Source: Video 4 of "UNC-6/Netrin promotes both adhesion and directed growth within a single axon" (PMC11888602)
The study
The authors film single axons growing in living, levamisole-anaesthetised L2 larvae of C. elegans and compare wild-type animals with mutants in guidance cues, their receptors and regulators. In wild-type adults the axon of the PDE neuron runs ventrally to the ventral nerve cord.

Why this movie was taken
It shows an animal lacking two secreted guidance cues, UNC-6/Netrin and SLT-1/Slit (genotype unc-6(ev400); slt-1(eh15)), for comparison with wild type and each single mutant. The paper's PDE outgrowth movies use a membrane marker, Plin-32::mCherry-PH, shown here in greyscale; in the paper's still images from this type of movie, PDE, the PVD neuron and the PDE sheath and socket glia are visible. Spinning-disk confocal, one image every 3 min for up to 4 h; the clock in this clip runs from 0 to 123 min in the frames seen. Single panel, scale bar 5 µm. A red circle is drawn on the later frame; the paper does not explain it. Body orientation is not labelled.

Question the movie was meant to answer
Without both cues, where does the PDE axon leave the cell body, in which direction does it grow, and how does its growth proceed over time?

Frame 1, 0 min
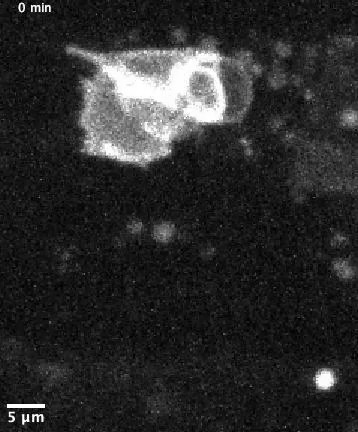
The postdeirid, a small sensory organ on the worm's flank, is caught here before any clear PDE axon has formed. PDE is a dopaminergic, ciliated mechanosensory neuron that arises in L2 from the same lineage as PVD and its own sheath and socket glia. lin-32 is a proneural gene active in this lineage, so its promoter labels the whole cluster, and the PH domain places mCherry at the plasma membrane, outlining somata and any new protrusion.

Normally the axon grows to the ventral cord. From other work, UNC-6/Netrin from ventral sources attracts axons through UNC-40/DCC, while SLT-1/Slit, made mainly by dorsal muscle, repels them through SAX-3/Robo; both bias where the growth machinery assembles. This animal lacks both cues, so the movie tests whether PDE can still polarise, and toward which side.

At 0 min, one strongly labelled cell with a rounded, membrane-rimmed body about 5 µm across, probably PDE, abuts broader, dimmer neighbours. A thick, bright arm leads away from it to a thin tip a few micrometres beyond the cluster; this could be a dendrite, a glial process or an early axon. No continuous process crosses the unlabelled tissue below the cluster, presumably the ventral side, and the isolated spots there are probably autofluorescent granules.

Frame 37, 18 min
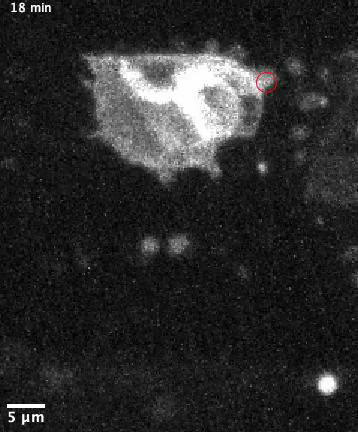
PDE, the bright neuron, begins pushing out what is probably its nascent axon, and not toward the presumed ventral side. A narrow process leaves the upper part of its soma, opposite the thick arm, by 3 min and crosses the dim neighbouring cell by 6 min. It then broadens at its base but gains little net length, its tip staying roughly 6–8 µm from the soma centre. The circle that appears at 15 min probably marks the tip the authors track.

So PDE still polarises without Netrin and Slit, as the dynamic membrane shows; the likely loss is the ventral bias on where actin-driven protrusion forms. The slow advance after the early burst would fit a tip that extends and retracts without a stable direction.

The opposite arm persists but shortens, losing its thin distal tip, which makes a dendrite likelier than an axon. The broad dim cell puts out short ventral-side spikes, but no axon emerges there.

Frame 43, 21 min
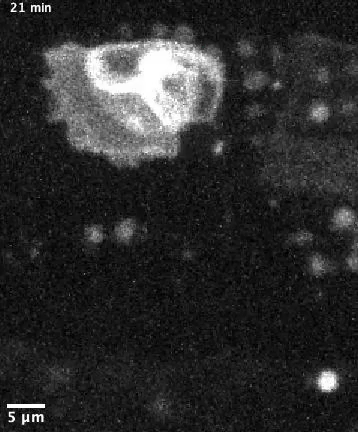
PDE has not extended its axon further over these 3 min. The upper process still arcs from the bright soma over the dim neighbouring cell, but it now merges with that cell's outer rim and no distinct tip projects beyond it. The tip may have been pulled back or may be lying along the neighbour's membrane. The worm's flank shifted by about 6 µm and new granules came into view, so a changed focal plane could also hide a thin tip.

The "opposite arm" now continues around a dark, nucleus-sized oval as an almost closed ring. My earlier dendrite reading therefore looks less secure: much of the arm may be the membrane of an adjoining cell body, perhaps PVD or a glial cell, or a PDE process wrapped against it.

The broad cell has lost one of its two ventral spikes and the other is blunter, consistent with short-lived actin protrusions. No axon leaves on the presumed ventral side.

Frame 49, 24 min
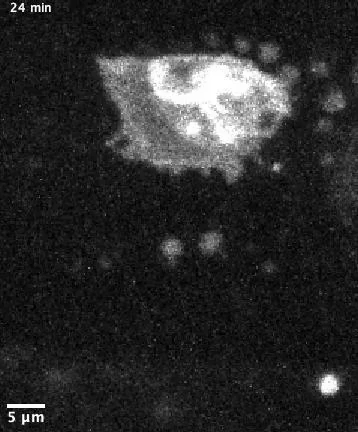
PDE has still not committed to an axon 24 minutes in, though its membrane keeps rearranging. The process on the side away from the ring is now a thick, bright lobe reaching about 4 µm from the soma centre. Beyond it, signal fades into the neighbour's rim with no free tip. This fits local protrusion without sustained extension, as expected if no stable cue holds actin assembly at one site. However, the flank slid a further 8–10 µm and the ring's outer side dimmed, so a tilted focal plane could explain part of the change.

The broad, dim cell changes more clearly: its ventral margin now bears several 1–2 µm spikes, a small hook projects from one side, and its upper corner is drawn to a point. This cell can therefore still protrude ventrally without Netrin or Slit. Its flat, angular outline suits a glial or epidermal relative better than a neuron, but that is a guess. No PDE axon crosses the ventral tissue.

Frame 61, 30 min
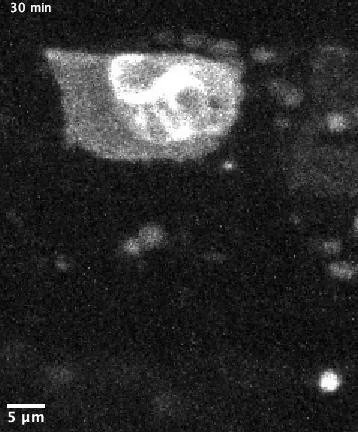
PDE still has no committed axon at 30 min, while the protrusions of its broad neighbour have collapsed. That cell's ventral spikes are gone by 27 min and its side hook has shrunk away by 30 min, leaving a smooth margin, although its drawn-out upper corner persists. Loss within one 3-min interval suits filopodia whose actin disassembles unless adhesion or a cue stabilises them; a shift in focus as the flank slid about 5–6 µm could contribute.

The brightest membrane now forms a continuous S-shaped band, closing around one dark, nucleus-sized oval and hooking over a second. Its free end curves back within the cluster, so membrane there is rearranging without outward growth. Faint strands below the band also stop inside the cluster, and no process enters the ventral tissue.

The second oval is the interior of the bright cell I called PDE's soma, which has kept its own dark centre since 0 min. The 6–7 µm ring beside it is therefore probably a second bright cell, outlined where the thick arm used to be, and either of the two could be PDE.

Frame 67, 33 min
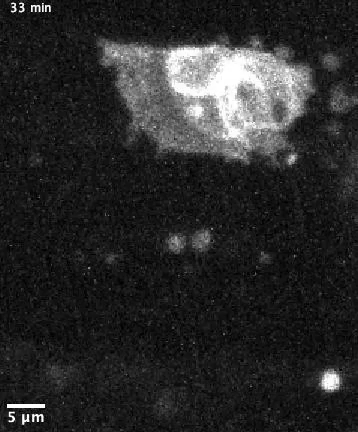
The broad neighbour has resumed protruding after its smooth-margined pause. Blunt 1–2 µm points now roughen its ventral edge and lower corner, and the margin on the far side has become angular and spread slightly outward. Regrowth within 3 min of the collapse supports cycling, short-lived actin protrusions that do not need Netrin or Slit. The flank slid another 7–8 µm, however, so a new focal plane may exaggerate the change.

Inside the cluster, the brightest membrane still encircles the first dark oval, but its branch beside the second is now more continuous, running about 5 µm ventrally to a bright end. The other faint strand has become an isolated spot, either retracted or seen in cross-section. This branch could be a PDE process feeling its way along neighbouring cells, or simply the border between two somata. It stops inside the cluster, so PDE still shows no axon entering the presumed ventral tissue.

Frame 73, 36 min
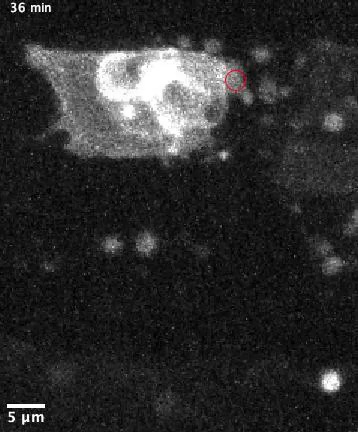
The circle now sits on a dim, narrow projection at the cluster's far end, about 10 µm from the brightest membrane. The membrane just ventral of it has pulled in by 1-2 µm, so the projection may be exposed as its surroundings retreat rather than actively growing. If this is the PDE tip, PDE is exploring along the flank rather than ventrally, as expected if protrusion persists without a ventral bias. However, its dim signal does not connect clearly to the bright band, so it could belong to a neighbour.

Within the cluster, the bright band thickens where its arms meet. One arm reaches about 1-2 µm further over the second oval, and the ventral branch broadens but still stops inside.

The broad neighbour loses most of its ventral points while its opposite side becomes concave between a drawn-out upper corner and a hair-thin lower spike, so its protrusion has changed site within 3 min. A 9 µm slide of the flank may exaggerate these differences. No axon enters the presumed ventral tissue.

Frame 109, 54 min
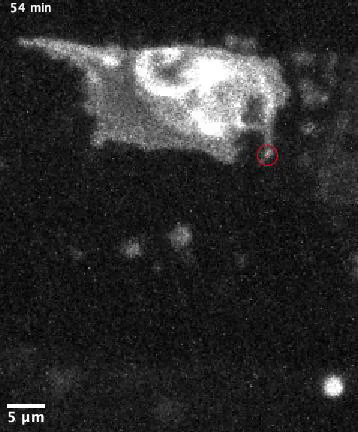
Cells at the cluster's far end, probably including PDE, keep protruding but do not settle on one direction. A thin ventral filament about 4 µm long appears below the bright branch at 39 min and is gone by 42. The far end then draws out along the flank, carrying the authors' circle, rounds up by 48 min, and sends out a 5-6 µm flank-directed point at 51 that is lost by 54. Meanwhile a thin process reaches about 3 µm ventrally and lasts from 48 to 54 min, and the circle moves onto its end.

So ventral outgrowth can start without Netrin or Slit; what may be missing is stabilisation of one protrusion over the others. The bright spot where the process ends has kept this place beside the cluster since 0 min, long before any stalk reached it, so it is probably a granule that the process has met rather than its swollen tip. The process arises beside a third dark oval, probably the dim, rimmed cell that has occupied this end since the start, so its parent cell is uncertain.

The broad cell's upper corner has lengthened by about 6 µm into a tapered arm along the flank, much steadier than its spikes, and a bright bead now sits at the arm's base. The arm is perhaps a dendrite, a glial process or a seam-cell extension.

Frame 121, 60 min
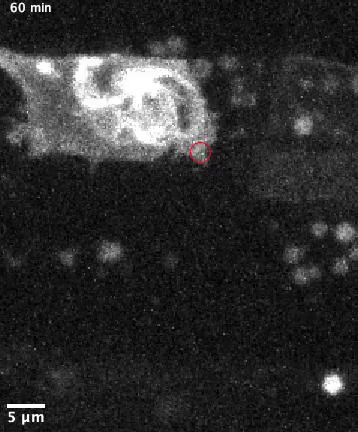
The ventral process swells rather than lengthening. At 57 min its thread still runs to the bright spot, without measurable advance: the small shift of the spot is within the wander it has shown since 0 min. By 60 min a blunt lobe about 4 µm wide occupies the thread's place, merging with the cluster's margin, and the circle now marks this lobe. The faint speck about 2 µm beyond it lies where the spot has always been, so it is probably that granule rather than a tip left behind by retraction. Broadening without advance would fit actin-driven protrusion spreading over a wide front instead of being focused into one leading tip, although a tilted focal plane as the flank slid about 8 µm could contribute.

The possible route is clearer: at 57 min, a continuous band runs from the brightest membrane around a rounded body to the process. The third oval narrows into a curved slit by 60 min but keeps a signal about three times that of unlabelled tissue, much like the interior of the dim cell seen at this end at the start. It is therefore more likely a cell than an open gap, and the band may be that cell's rim, a PDE process lying on it, or both.

The broad neighbour loses one blunt ventral point and shows a thin new spike elsewhere.

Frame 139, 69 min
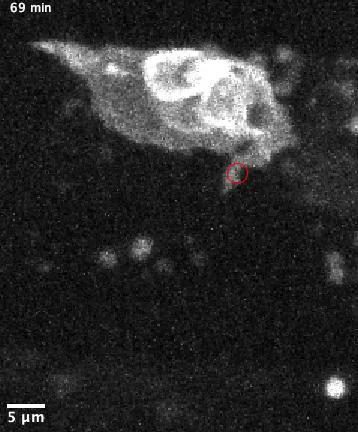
The ventral process has gone from a broad front back to a narrow, advancing one. At 63 min the lobe is still wide, with a two-bumped ventral edge, and by 66 min it stands out as a blunt block about 2-3 µm long. By 69 min a slimmer extension reaches about 5 µm beyond the cluster margin, tapering as it slants ventrally and back beneath the broad cell. That is roughly 2 µm gained in 3 min, fast compared with the preceding stall. Actin assembly has probably refocused at one corner of the lobe, so PDE's probable axon can grow ventrally without Netrin or Slit, but hesitantly.

A new dark gap opens beside its base, as if the process is separating from neighbouring cells. The curved slit widens into an oval again, still brighter inside than unlabelled tissue, which suits a dim cell changing its outline.

The broad neighbour loses its ventral points and becomes smooth by 69 min while its tapered arm persists, although sliding of the flank may have altered the focal plane.

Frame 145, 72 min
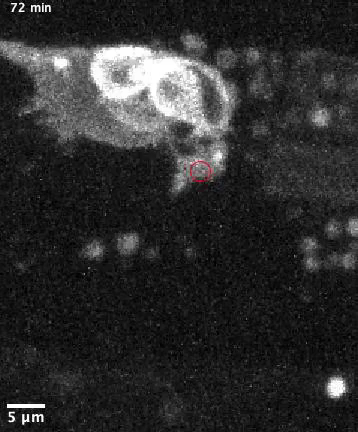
PDE's probable axon is broadening at its front again rather than speeding ahead. The slanting spike persists, thicker and brighter, but gains only about 1 µm relative to the cluster. The lobe beside it advances about 2 µm, making a fan roughly 7 µm wide, with the circle in its middle. Actin assembly is probably active across the whole front, as in a growth cone without one dominant leading site, though it remains ventrally directed without Netrin or Slit.

The fan is now better separated from the cell bodies, with dark gaps crossed by thin strands. A slender band runs from the second rounded cell, around a crescent-shaped area, to the fan's bright base. Inside the crescent the signal is clearly higher than in the true gaps under the fan, so the crescent is probably a dim cell and the band its rim. An axon leaving on the far side could run along this rim, but the band alone does not show it. A changed focal plane as the flank slid about 7 µm may have sharpened these boundaries.

The broad neighbour regrows points of up to 3 µm beneath its tapered arm.

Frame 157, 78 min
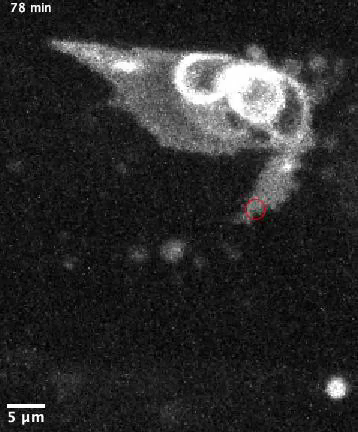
PDE's probable axon resolves its broad fan into one ventrally directed process, its clearest advance so far. At 75 min the front still has two competing corners: the leading spike, about 2 µm further out, and a new short point on the opposite side. By 78 min that second point is gone. What remains is a strap about 4 µm wide, reaching roughly 10-11 µm from the cluster margin and slanting beneath the broad cell to a faint, thin tip. The tip has gained about 3-4 µm in 6 min.

Protrusion has therefore probably concentrated at one corner while the other withdrew, so a winner can emerge without Netrin or Slit, perhaps through remaining cues or self-reinforcing polarity. The strands tying the fan to the cluster have vanished, leaving a narrow attachment at the far end. The outer band and the brightest cell's ventral end both come close to this attachment, so the parent cell and the exit site remain uncertain.

The broad neighbour again loses its ventral points, though the flank's 11 µm slide may have changed focus.

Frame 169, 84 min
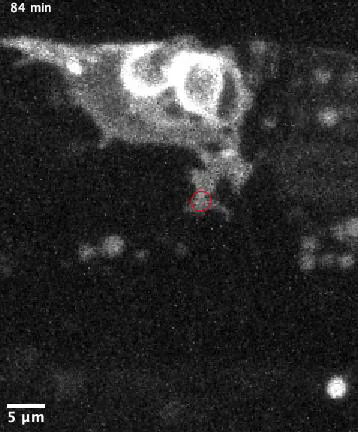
PDE's probable axon loses the single front it had just gained, so the "winner" I described at 78 min was temporary. By 81 min the strap has spread into a fan about 8 µm wide with two corners, and its leading tip has drawn back about 2 µm toward the cluster. By 84 min the middle of the fan has withdrawn, leaving a fork: the circled branch points almost straight ventrally and reaches about 8 µm, while its rival reaches about 5 µm. Fine 2-3 µm filaments splay from the longer tip, probably actin-rich filopodia. Protrusion therefore continues without Netrin or Slit, but its dominant site keeps shifting, so activity yields little net growth.

The brightest cell's ventral end now tapers toward the process base, so a more direct ventral exit from this soma is possible and the far-side route is less secure.

The broad neighbour regrows a ventral point as its margin turns concave, though a 7 µm flank slide may have altered focus.

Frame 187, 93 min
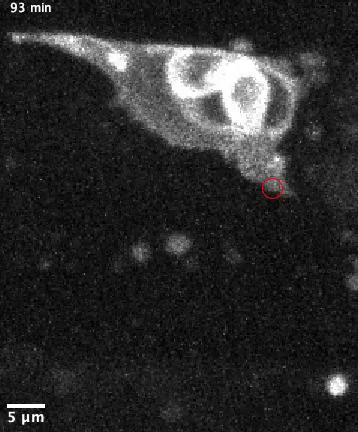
PDE's probable axon resolves its fork into one process, then shortens and swings its tip instead of growing ventrally. By 87 min the shorter branch is gone and a thin filament about 3 µm long slants from the tip beneath the broad cell. By 90 min that filament is lost and the end is blunt. By 93 min the process is a wedge, its short spike now pointing to the opposite side. Measured from the brightest soma, the circled tip draws back about 2 µm after 87 min. Winning over the rival branch thus does not lock in a direction, as expected if protrusion sites keep turning over without Netrin and Slit.

The gaps at the process base close, and the brightest soma becomes teardrop-shaped, pointing into it. This favours a direct ventral exit, although the process is as dim as the broad neighbour, so a contribution from that cell remains possible.

The neighbour's tapered arm persists while its ventral margin smooths and becomes slanted; a flank slide of about 6 µm may affect focus.

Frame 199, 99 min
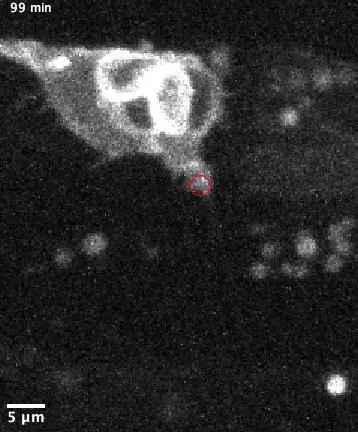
PDE's probable axon pulls back and then regrows within two sampling intervals, ending with almost no net gain. By 96 min the circled tip has drawn about 2 µm toward the brightest soma, and a short spike now points beneath the broad cell. By 99 min that spike is gone and a narrower, knob-ended process about 2-3 µm wide has recovered nearly all the loss, pointing ventrally and slightly to the opposite side. The tip shows the same reversal against nearby granules, so the 12-13 µm flank slide alone is an unlikely cause. Protrusion is probably dismantled and rebuilt at shifting sites, still ventrally overall despite the absence of Netrin and Slit.

The brightest soma loses its teardrop point and ends bluntly, while the band around the dark oval also meets the process base; the direct ventral exit I favoured at 93 min is therefore unsettled again.

The broad neighbour forms a ventral point at 96 min that bears a faint filament about 3 µm long by 99 min.

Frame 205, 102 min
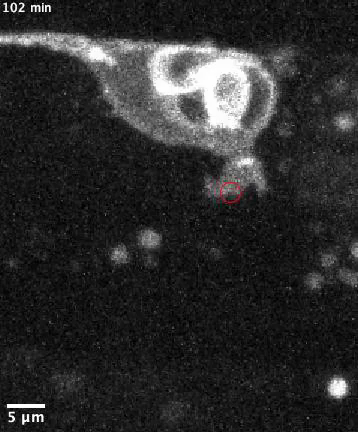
PDE's probable axon spreads sideways again, so the narrow process rebuilt at 99 min does not persist. Within 3 min, its knob-ended tip becomes a forked fan about 8 µm wide. One arm points ventrally on the far side, while a broader, fainter arm sweeps back beneath the broad cell and carries the circle. Measured from the brightest soma, the circled site shifts about 3-4 µm sideways but only 1-2 µm ventrally. The same shift against nearby granules makes the 7 µm flank slide an unlikely cause. Actin assembly has probably restarted at two competing sites, as in the 84 min fork, so the front stays ventral without Netrin or Slit but keeps changing heading.

The process base narrows to a neck, with a bright bar just beyond it that was a smaller spot at 99 min. A bright spot has kept close to this place since before the process existed, so the bar is probably that granule with folded or edge-on membrane over it. Both the soma and the outer band still converge here, leaving the exit route unresolved.

The broad neighbour loses its ventral point and filament, while its tapered arm persists.

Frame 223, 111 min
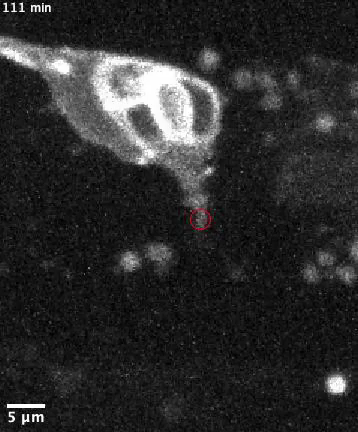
PDE's probable axon makes its longest ventral advance so far, then loses over half of it. At 105 min its front is still a fork of two roughly equal arms. By 108 min the arm beneath the broad cell is gone, and the other side has become a thread about 1 µm wide with a knobbed tip, circled about 18 µm from the centre of the brightest soma. That is 4-5 µm gained in 3 min. By 111 min the tip has drawn back about 3 µm, leaving a shorter, blunt process and a net gain near 2 µm. Nearby granules show the same reversal, so flank sliding alone is unlikely, although the dim tip could have a thread out of focus.

Protrusion can therefore focus and move ventrally without Netrin or Slit, but is probably not stabilised there, perhaps for lack of microtubule support or adhesion.

The bright bar shrinks to a spot that stays at the process base, so it is not travelling with the tip. The base is now a dim cone beneath both bright soma and outer band, so the exit route remains unresolved.

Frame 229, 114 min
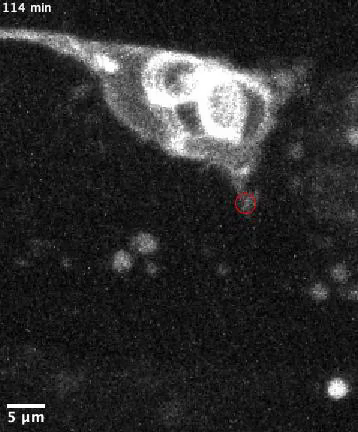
PDE's probable axon keeps retracting, so it has now lost most of the advance it made at 108 min. The circled tip lies about 13 µm from the centre of the brightest soma, down from about 15 µm, and the blunt lobe behind it has thinned to a faint stalk. Nearby granules did not move with the flank, which slid 6-7 µm, yet the tip also lies further above the brightest ventral granule, supporting real withdrawal. The front is probably being dismantled faster than it is rebuilt, although the very dim tip could be partly out of focus.

A dim wedge about 4-5 µm long touches the cluster's far upper margin, along the flank and away from the ventral side. A similar wedge was there at 105-108 min and came apart into separate granules at 111 min, when the cluster had slid away from them. It is therefore probably the same granules touching the margin again rather than a new protrusion competing with the ventral one.

The bright spot stays at the process base. The broad neighbour remains smooth ventrally and keeps its tapered arm.

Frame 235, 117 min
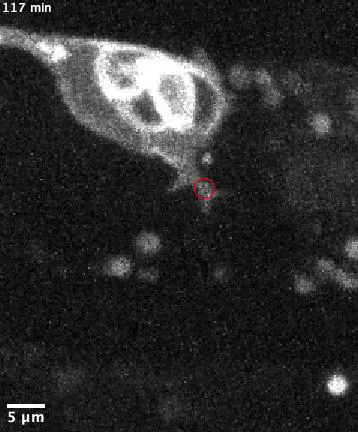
PDE's probable axon stops retracting and re-forms a fork. The circled tip stays about 13 µm from the centre of the brightest soma, while the faint stalk seen at 114 min has filled out into a wedge with a new arm, about 2-3 µm long, sweeping back beneath the broad cell. A faint speck 2-3 µm beyond the circle may be a thin filament on the ventral branch. Actin assembly has probably restarted at two competing sites, as at 84 and 102 min: without Netrin and Slit, the growth machinery recovers but does not settle on one heading. The cluster slid about 7 µm, so a sharper focal plane may contribute to the filling-out.

The bright spot now lies outside the process across a dark gap, so it may be a granule or shed membrane rather than a fold at the base. The far-side wedge I noted at 114 min is gone, with separate granules beyond the margin, which makes overlapping granules its likelier explanation.

The broad neighbour's ventral rim now runs continuously into the process, keeping its contribution possible.

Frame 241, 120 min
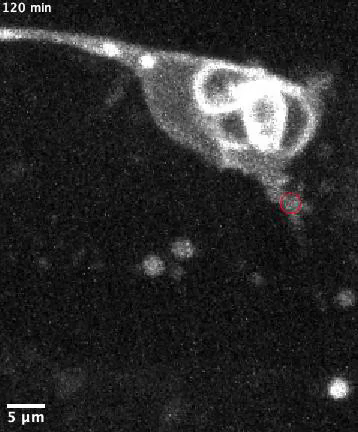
PDE's probable axon resolves its fork again but gains no ground. The arm that swept back beneath the broad cell at 117 min is gone, leaving a single narrow cone that slants ventrally and toward the far side. The circled tip is about 12.5 µm from the centre of the brightest soma, against about 13 µm before. A very faint, tapering filament now runs perhaps 3-5 µm beyond it, where only a speck showed earlier. Protrusion has probably collapsed on one side while thin, actin-based exploration continues on the other, the same turnover without a fixed heading seen at 78 and 93 min. The filament is near the noise level, so its length is uncertain.

The bright spot beside the base no longer stands out; it may be a granule now out of focus or hidden against the process. The far upper wedge reappears, but granules slid only about 5 µm while the cluster slid about 12 µm, so overlap still explains it well.

The broad neighbour keeps its tapered arm. The bead at the arm's base has been there since about 54 min, and a second bright bead now stands further out along the arm; these are possibly membrane swellings or vesicles held in place.

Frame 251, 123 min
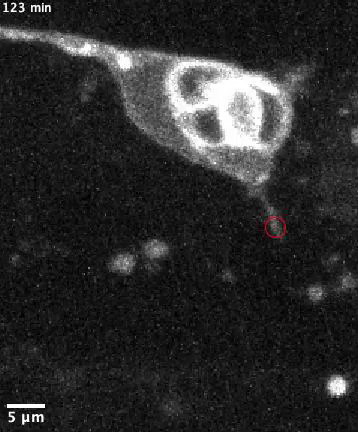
PDE's probable axon advances again, stretching its cone into a thread about 1 µm wide with a faint knobbed tip. That tip lies about 16 µm from the centre of the brightest soma, up from 12.5 µm but short of the 18 µm reached at 108 min, and it also nears the brightest ventral granule, so growth is likely real. It now lies where the faint filament ran at 120 min, suggesting that membrane followed an exploratory filament; part of the gain may simply be that filament becoming visible. At 123 min the process has a ventral heading without Netrin or Slit, but no sustained advance.

The brightest soma now ends in a flat, closed ventral rim, while the thread leaves a dim wedge continuous with the broad neighbour. This weakens the direct exit and strengthens that cell's possible contribution.

The far upper wedge is still present, but it trails the cluster's small slide, as the granules there did when they separated from the margin at 111 and 117 min. Overlapping granules remain its likelier explanation. The tapered arm's beads hold position, so they are not being transported.

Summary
The postdeirid's lineage-related cells build processes from a dynamic membrane, outlined here by mCherry-PH; Netrin and Slit normally bias that protrusion ventrally. At 0 min no clear PDE axon exists. Until about 45 min, membrane rearranges within the cluster, while short spikes and flank-directed points come and go at its far end. A ventral process persists from 48 min, swells into a lobe by 60 min, and becomes a fan at 72 min. It then alternates between broad or forked fronts (84, 102, 117 min) and single narrow ones (78, 99, 120 min). It reaches about 18 µm from the brightest soma at 108 min, falls back to about 13 µm by 114 min, and ends as a thread at about 16 µm at 123 min, short of any visible cord.

Probably actin assembly continues but its dominant site keeps moving. Meanwhile the broad neighbour loses its spikes and builds a steady arm along the flank, and the cluster becomes compact.

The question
The movie answers this partly. The circle, which in the paper's wild-type movie follows the axon tip, sits at the cluster's far end along the flank until 51 min and turns ventral only at 54 min. The exact exit site stays unresolved: the process leaves the ventral margin near the far end (72, 102, 123 min), where soma, the rim of a dim cell and the broad cell all meet. Its direction is then mostly ventral, with repeated swings along the flank. Ventral is presumed from the paper's wild-type movie, where the axon leaves the cluster on the same side toward the cord. Between 54 and 123 min the circle gains only about 8-9 µm, through bursts and retractions (96, 108, 114, 123 min).

In that wild-type movie the axon leaves the ventral side of the brightest cells directly and advances about 9 µm in 12 min. It later spreads along the flank too, so sideways spreading alone is not a mutant feature; repeated large retraction and slow net gain are the contrast. The single mutants' movies differ: the unc-6 axon runs straight ventrally at first, whereas in slt-1 the circle lingers at the far end for about an hour before turning ventral. The flank-directed start is therefore not unique to losing both cues. With one animal per genotype and unmatched starting times, these comparisons are suggestive only.

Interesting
1. The process's largest advances (78, 108, 123 min) end in a narrow front, whereas forks gain little. Competition between sites may limit growth. My confidence is low to moderate: narrow fronts at 99 and 120 min gained little or nothing, and the wild-type growth cone advances quickly while broad. Imaging PDE-specific F-actin and microtubules, with tip speed scored against front width, would test it.

2. The broad cell's arm lengthens along the flank by about 13 µm between 30 and 96 min, roughly 0.2 µm per minute, while its ventral spikes vanish. The wild-type broad cell also draws out its corner on the same side, so this growth probably does not depend on Netrin or Slit. The arm is certain; its identity is not. It could be a PVD dendrite or a glial process. Cell-specific markers and Wnt-pathway mutants would distinguish these possibilities.

3. The cluster changes from an angular sheet (0 min) to a smooth group of bright-rimmed ovals (102, 123 min). Glia may be wrapping the neurons, or the cells may simply be rounding together. Bright-rimmed compartments also appear in the wild-type movie, so this is probably normal maturation. My confidence is low, because focus shifted. Two-marker z-stacks of neurons and glia, and glial ablation, would test wrapping and whether it affects axon exit.

